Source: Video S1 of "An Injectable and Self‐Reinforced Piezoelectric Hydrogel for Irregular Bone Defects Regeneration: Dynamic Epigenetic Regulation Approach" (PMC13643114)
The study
The authors make a hydrogel from silk fibroin, tyramine-modified carboxymethyl cellulose and MXene-cellulose nanofibres, which produces voltage when compressed. They test how bone marrow stromal cells (BMSCs, probably rat) respond to it. Ring-shaped gels are compressed cyclically while cells sit in the centre, not directly compressed.

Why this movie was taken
It is most likely part of the live time-series calcium imaging of BMSCs loaded with Fluo-4 AM (green, brighter when intracellular calcium rises). The series included piezoelectric stimulation and the calcium chelator BAPTA-AM. Which condition this file shows (control, gel, compressed gel, or with BAPTA-AM) is not stated. Single panel, 100 frames, 512 by 512 pixels; no clock or scale bar is visible, and frame interval and scale are not given.

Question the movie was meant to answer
Does the calcium signal in individual BMSCs change over the recording under this condition, and if so, how and in which cells?

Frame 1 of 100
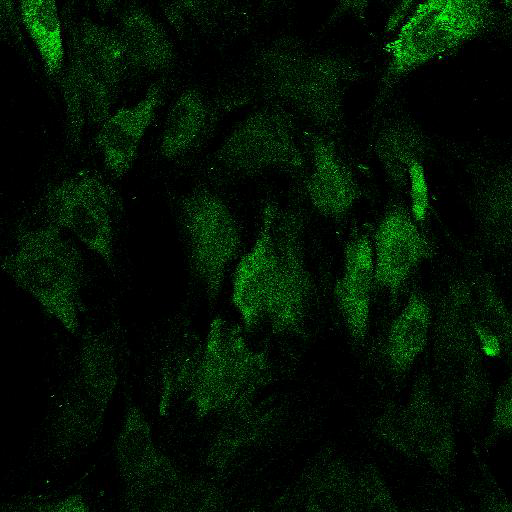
These bone marrow stromal cells are adherent, spread and irregular in shape, and they lie close together with bare gaps between some of them. Resting cells of this kind hold cytosolic calcium near 100 nM, thousands of times below the level outside, by pumping it out through the plasma membrane and into the endoplasmic reticulum. Opening voltage-gated or stretch-activated channels, or releasing stores through IP3 receptors, raises it within seconds, and the pumps then bring it down. In osteogenic cells such signals can feed calmodulin, CaMKII and NFAT. The experiment asks whether voltage from a compressed gel can trigger them; which condition this file shows is unknown.

At the start most cells seem to be near rest, with Fluo-4 dim and diffuse through the cell body. The population is uneven: two cells at the upper edge, a narrow spindle-shaped cell and a small compact body are much brighter, while several central cells are intermediate. Some cells show a darker oval, probably the nucleus. The bright ones may have higher calcium, but Fluo-4 is not ratiometric, so heavier dye loading, a thicker or rounded-up cell, or a damaged one could look the same. Only change within each cell over time can separate these.

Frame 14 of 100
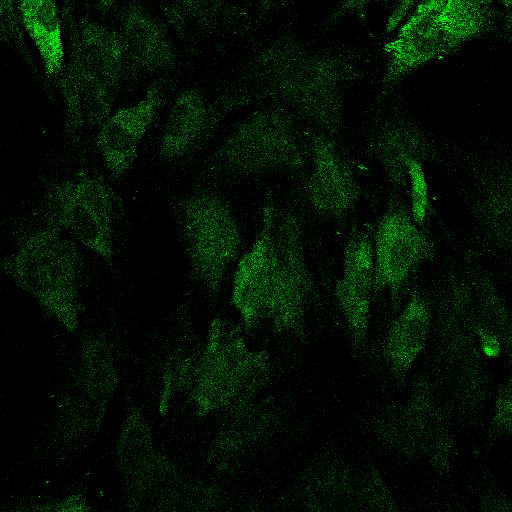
The stromal cells show no calcium transient over this stretch, and no wave passes between neighbours. The cells at the upper edge, the spindle-shaped cell and the compact body stay the brightest, so their signal is not a brief spike caught at the start. Sustained high calcium, heavier dye loading, greater thickness or damage all remain possible.

Fluo-4 already dims in most cells, by about 13% in the typical cell. The loss follows place rather than brightness: the bright cell at the upper-left edge loses nothing and dim cells near the upper edge lose little, while cells toward the opposite side lose up to about 20%. A smooth, shared loss is more probably bleaching or dye leaking out through anion transporters than the cells pumping calcium down together, although a common fall, as a chelator could cause, cannot be excluded. Its grading across the field suggests uneven illumination or focus more than differences between cells. The cells keep their outlines and positions, so movement does not explain it. If voltage is already being applied, it has not yet produced a visible calcium rise here.

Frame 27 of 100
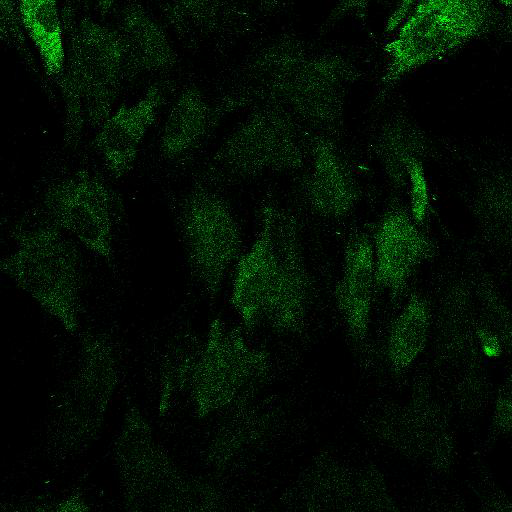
The stromal cells again stay quiet: no cell fires a distinct transient, and no rise spreads between neighbours. Fluo-4 keeps fading through most cells, which now hold about 73% of their starting signal, with no abrupt step that would mark a channel opening or a store release. The bright cell at the upper-left edge has still lost almost nothing, and some dim cells along that edge have even brightened by about 10%. Because bright and dim cells there behave alike, this is more probably a slight focus tilt or uneven illumination than calcium entry. The shared decline still fits bleaching or dye loss best, though a slow common fall in calcium remains possible.

The fading is not quite equal among the central cells. The rounded cell beside the narrow one keeps about 80% of its signal, against about 69% in the large central cell, and its nuclear area has hardly dimmed, so its dark oval is faint. A small, slow calcium gain offsetting the loss could do this, since calcium can enter the nucleus and brighten the dye there, but a different dye-export rate or a small shift of the nucleus in the focal plane could do the same. The difference is too small to call a response.

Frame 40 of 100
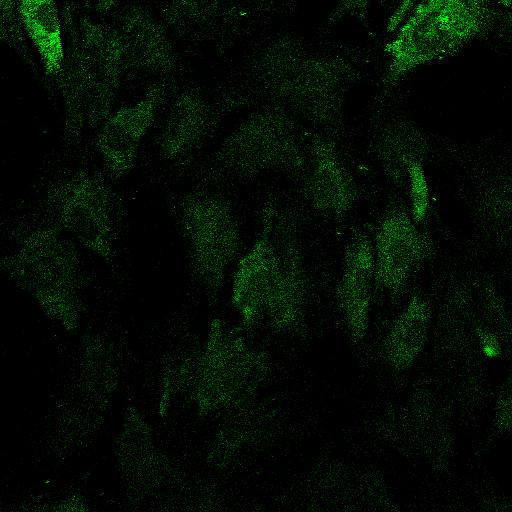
The stromal cells remain without a distinct calcium transient and no rise passes to a neighbour, while Fluo-4 goes on fading across the field, to about 62% of its starting level in the typical cell. The rounded cell beside the narrow one now loses its earlier advantage: it dims by nearly a quarter over this stretch, against about 14% in most cells, and matches the large central cell by the end. A small calcium elevation subsiding back toward rest could explain this, but it is a weak case in one cell. The spindle-shaped cell and compact body also lose signal, which makes a progressive calcium overload in them less likely, though a stable high level or heavy dye loading still fits.

The rounded cell's fall is steepest over its nucleus, which drops by more than a third from about frame 27, so its dark oval becomes clearer. Falling nuclear calcium would look like this, and so would the nucleus shifting in the focal plane. The dye remaining around it may be partly trapped in organelles, as AM dyes often are, where it would report cytosolic calcium poorly. Bleaching or dye loss still explains the shared decline best, but a slow common calcium fall is not ruled out.

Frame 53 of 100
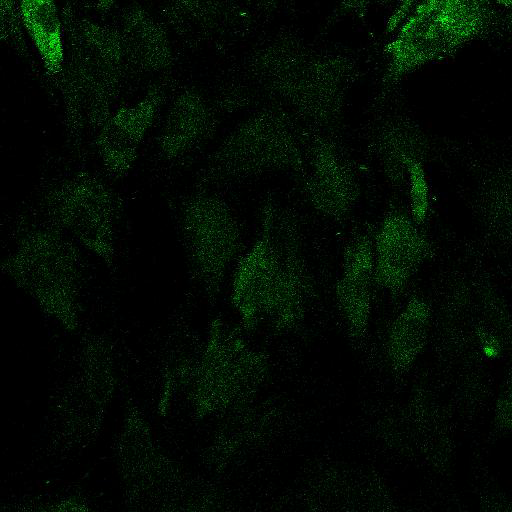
The stromal cells pass the midpoint of the recording still without a calcium transient, and no rise spreads to a neighbour. Fluo-4 loses roughly another 12%, so the typical cell is down to a little over half its starting signal, and the small ups and downs in the central cells are no larger than frame-to-frame noise. The rounded cell again looks slightly better preserved than its narrow neighbour, but the gap is too small to count as calcium entry.

The cells at the upper edge stay brightest because they fade least; the spindle-shaped cell, as bright as the upper-left edge cell at the start, has lost about 40% and now falls clearly below it. Some human mesenchymal stem cells oscillate spontaneously in calcium while others do not (PMC4203723); oscillation would show as separate rises and falls, and none appears here. Very brief events could be missed, since the frame interval is unknown. The darker oval in the rounded cell varies in clarity from frame to frame, so it is weak evidence for organelle-trapped dye. The quiet fits an unstimulated or chelated culture, but equally a stimulus that is ineffective or not yet applied.

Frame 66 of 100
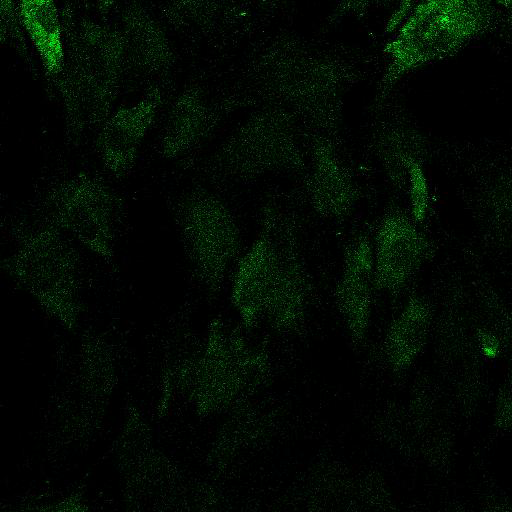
The stromal cells stay in the same quiet state: no cell fires a calcium transient, and no rise travels between neighbours. Fluo-4 fades by roughly another 12%, leaving the typical cell with about half its starting signal, while the two cells at the upper edge remain clearly the brightest. The brighter patch at one end of the narrow cell has been there since the start and dims along with the rest of that cell. It is probably a thicker or organelle-rich region beside the nucleus that holds more dye, not a local store release.

The large central cell dims without changing its outline, so it is not visibly contracting or detaching. With strongly and weakly fluorescent cells still drifting the same way, bleaching or dye loss remains the simplest explanation. A chelator slowly lowering calcium could look similar, and one wavelength cannot separate them. If compression is under way, any voltage reaching these cells is not producing a calcium rise large or long enough to see against this decline.

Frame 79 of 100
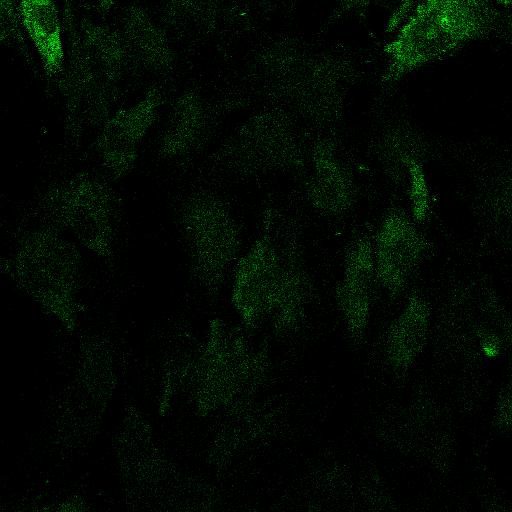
One stromal cell now shows the first candidate calcium signal. The bright cell at the upper-left edge brightens as a whole by about 11% over frames 70 to 73, then returns to its earlier course. Its nuclear area rises proportionally more, by about 30%, so the dark oval briefly fills in. A small calcium rise spreading through cytosol and nucleus would do this; in hippocampal neurons calcium passes freely across the nuclear envelope (PMC1950097). The adjacent cells and the other bright edge cell do not change, so a field-wide focus or lamp shift is unlikely, though a brief local movement of this cell is not excluded. Nothing spreads to a neighbour. One small event in one cell looks more like spontaneous activity than a response of the culture to a stimulus.

The large central cell, the narrow cell and the rounded cell change only within flicker around the shared fading, which is slowing: the typical cell loses about 7% here. The compact body keeps its bright spot. This long quiet in most cells also does not show that they can respond: without a final ATP or ionophore challenge, blocked signalling, poor dye response and absence of a stimulus look alike.

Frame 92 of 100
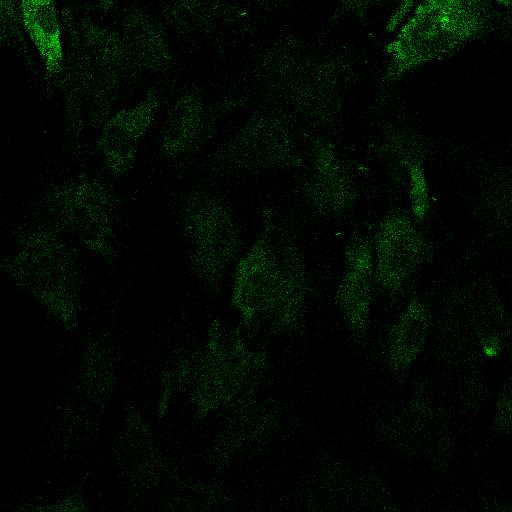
The stromal cells fall quiet again: no cell fires a transient, and no rise spreads between neighbours. The upper-left edge cell does not repeat its small rise, so it is not oscillating over this stretch. Fluo-4 fades by about another 8% in the typical cell, including the large central cell. The cells at the upper edge stay brightest, which suggests a stable difference between cells, in dye loading, thickness or resting calcium, rather than signalling during the movie.

The narrow cell keeps its brighter patch near one end, in place and without spreading, as expected of thicker or organelle-rich cytoplasm beside the nucleus rather than repeated store release.

So far the cells show a slow, shared decline, best explained by bleaching or dye loss, and one small, isolated rise in a single cell. This would suit a control or BAPTA-AM culture, but does not identify the condition or show that chelation blocked a response.

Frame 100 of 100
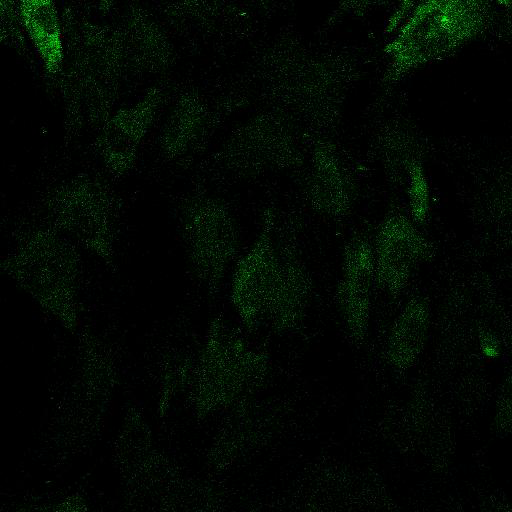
The stromal cells end the recording without a further calcium transient, and no rise passes between neighbours. Fluo-4 still fades, by about 5% over these last frames, so the slow loss has not stopped. A dark oval, probably the nucleus, can be made out in the narrow cell, the rounded cell and the bright upper-left edge cell. Its clarity varies from frame to frame, but not in step between cells, so noise in the now weak signal is likelier than a shared focus shift or nuclear calcium changes. The narrow cell's brighter patch lies beside this oval, which fits thicker or organelle-rich cytoplasm next to the nucleus.

Over the whole movie, the typical cell loses about 60% of its signal, smoothly and ever more slowly, while cells near the upper edge lose less. Bleaching or dye loss probably explains this, though a slow shared calcium fall remains possible. Apart from the upper-left edge cell's brief, small rise, the cells show no detectable response, but whether they were unstimulated, chelated or unresponsive needs the matched conditions and a positive control.

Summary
Bone marrow stromal cells keep resting cytosolic calcium near 100 nM by pumping it out of the cell and into the endoplasmic reticulum. Opening membrane channels or IP3 receptors raises it within seconds, which Fluo-4 would report as a brightening. Here nearly all cells stay quiet: at frame 1 most are dim to intermediate, while two upper-edge cells, a spindle-shaped cell and a compact body are brighter. Fluo-4 then falls smoothly and ever more slowly, leaving the typical cell about 73% of its signal at frame 27, 54% at frame 53, 44% at frame 79 and 39% at frame 100. One cell, at the upper-left edge, brightens briefly by about 11% in frames 70 to 73, more strongly over its nucleus. No rise passes between neighbours, and the cells keep their outlines. The shared decline is probably bleaching or dye loss, though a slow common calcium fall could add to it. Times are frame numbers only, because the interval is unknown.

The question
The movie answers this partly. The signal changes in most cells, but as a gradual decline, not as rises or oscillations. The only distinct event is the small, four-frame rise in the upper-left edge cell, a probable but unconfirmed calcium transient. Larger events would have been seen: another recording of the series (Supporting File 4) shows cells brightening several-fold, one after another, whereas Supporting Files 3 and 5 are mostly quiet and fade as here. Fluo-4 has one wavelength, so the decline cannot be assigned to calcium rather than dye. The culture therefore shows no detectable general response under this condition, but the condition of each file is unidentified. Brief events between frames could be missed. Knowing which files are control, compressed gel and BAPTA-AM, and a final ionophore or ATP challenge in these same cells, are needed to interpret the silence.

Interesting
First, the upper-left edge cell's brief rise involves the nucleus as well as the cytosol, while adjacent cells and the other bright edge cell stay flat. It may be a spontaneous calcium transient in one cell; a local movement is the alternative. Confidence is moderate; faster imaging with a calcium-insensitive dye would test it. The rounded cell beside the narrow one may show a weaker case, holding its nuclear signal until about frame 27 and then dropping faster than its neighbours. Confidence there is low.

Second, the cells differ strongly in Fluo-4 signal from the start. This could reflect resting calcium, dye uptake or cell thickness; ratiometric Fura-2 would help separate these. The compact body's bright spot loses about half its signal while its remainder loses about 70%, and a small bright spot in the upper-right edge cell stands out as its surroundings dim. These may be dye trapped in organelles, or damaged material in the compact body. Confidence is low; organelle markers, a viability dye and z-stacks would test this.

Third, the decline depends on place, not brightness: cells near the upper edge, bright or dim, lose least, and some dim ones first brighten slightly. Supporting File 3 fades with the same gradient, so uneven illumination or focus drift is likelier than differences in calcium or dye export. Confidence is moderate. Flat-field correction, a focus lock and varied illumination would test it.

